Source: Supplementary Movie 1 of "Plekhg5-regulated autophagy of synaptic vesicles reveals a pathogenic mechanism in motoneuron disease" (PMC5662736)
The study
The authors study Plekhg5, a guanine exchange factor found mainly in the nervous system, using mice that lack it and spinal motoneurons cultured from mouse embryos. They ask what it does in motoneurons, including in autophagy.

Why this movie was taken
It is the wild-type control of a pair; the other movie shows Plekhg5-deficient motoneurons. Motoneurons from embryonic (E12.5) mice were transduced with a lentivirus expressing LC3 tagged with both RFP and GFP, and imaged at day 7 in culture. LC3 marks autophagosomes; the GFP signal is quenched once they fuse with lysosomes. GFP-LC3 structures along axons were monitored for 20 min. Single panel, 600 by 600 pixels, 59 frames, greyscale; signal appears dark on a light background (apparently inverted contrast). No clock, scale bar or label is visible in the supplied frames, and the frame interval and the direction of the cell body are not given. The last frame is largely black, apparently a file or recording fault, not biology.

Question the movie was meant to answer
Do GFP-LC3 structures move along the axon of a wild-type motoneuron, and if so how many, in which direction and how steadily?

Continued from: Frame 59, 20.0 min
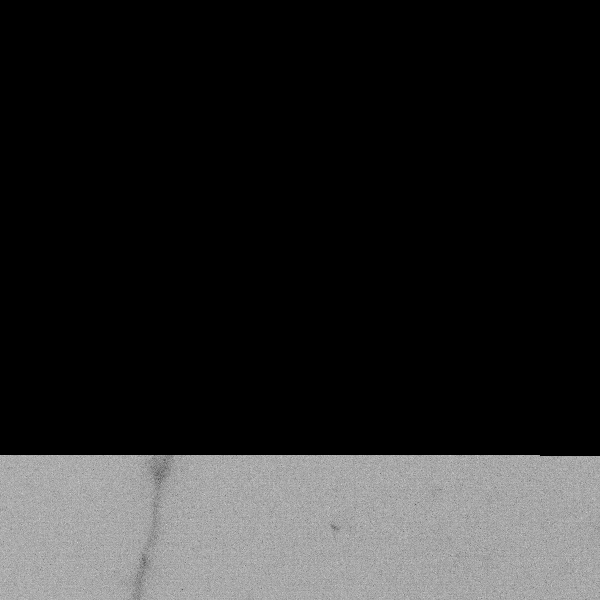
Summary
Autophagosomes carry LC3 on their membranes, and in other neurons motors move them along microtubules while acidification gradually quenches their GFP. This wild-type axon held a diffuse GFP-LC3 pool plus discrete foci, probably autophagosomes, that ran and paused independently. The compact focus beyond the bend started moving by 1.0 min, advanced in steps and was leaving view at 10.0 min. Faint foci moved toward the bend at 0.3–3.8 min, again at about 2.1–5.9 min from the midway accumulation, and again late in the movie. Another crossed the thin stretch from the start and merged with the broad accumulation at about 8 min. Near the bend, cargo crowded, overlapped and separated: a pair closed by 1.0 min and parted by 3.8 min, the trailing focus set off around 9.7 min, and another left by 13.8 min. A focus in the shaft slid onto a side projection after about 2.8 min, waited there, and returned at 8.3–8.6 min; a second spot came in from the projection at 15.9–16.6 min. The broad accumulation stayed anchored, and the midway one stayed in place while faint cargo stopped at it or left. Clear shaft movements shared one direction, consistent with dynein on uniformly oriented microtubules, though no motor was tested.

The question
The movie answers this partly. GFP-LC3 structures clearly move: the compact focus shifts between 0.0 and 2.1 min and reaches the edge of view by 10.0 min, while the axon stays put. The released leader lies well ahead of the crowded site at 17.9 min, and a thin-stretch focus enters view at about 16.2 min and advances again by 20.0 min. I estimate ten to twelve mobile structures, with faint ones perhaps counted twice or missed. Clear travel along the shaft goes one way, in short runs and pauses; only the side projection shows movement out and back. Without the soma's position, it cannot be called retrograde; without a scale, it has no absolute speed. In the companion Plekhg5-deficient movie, only about two foci clearly creep along the axon, but that file is much shorter, with no stated frame interval, so one axon of each cannot establish a difference.

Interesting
First, neighbouring foci repeatedly met and then separated, so axonal autophagosomes may dock or queue without fusing. Separation is fairly certain, physical docking is not. Super-resolution imaging with lysosome markers, plus the RFP channel, could distinguish overlap, docking and acidification.

Second, the side projection seems to act as a siding for LC3-bearing cargo. I am fairly confident that one focus left the shaft, waited on the projection and came back, and less sure of the second spot, which first moved farther out and later came in. The projection could be a branch, or another neurite lying across the axon. A membrane marker, an early autophagosome marker such as ATG13 and EB3 comets would test whether any autophagosomes form there and show microtubule polarity.

Third, cargo slows at recurrent places: the crowded site, the bend, the midway accumulation and a spot between these last two. These could be varicosities, microtubule ends or organelle clusters. The pauses are moderately well supported, their cause is a guess. Imaging microtubules, mitochondria and LC3 together, with faster sampling, would test whether obstacles predict pauses; acute dynein inhibition would test the motor.

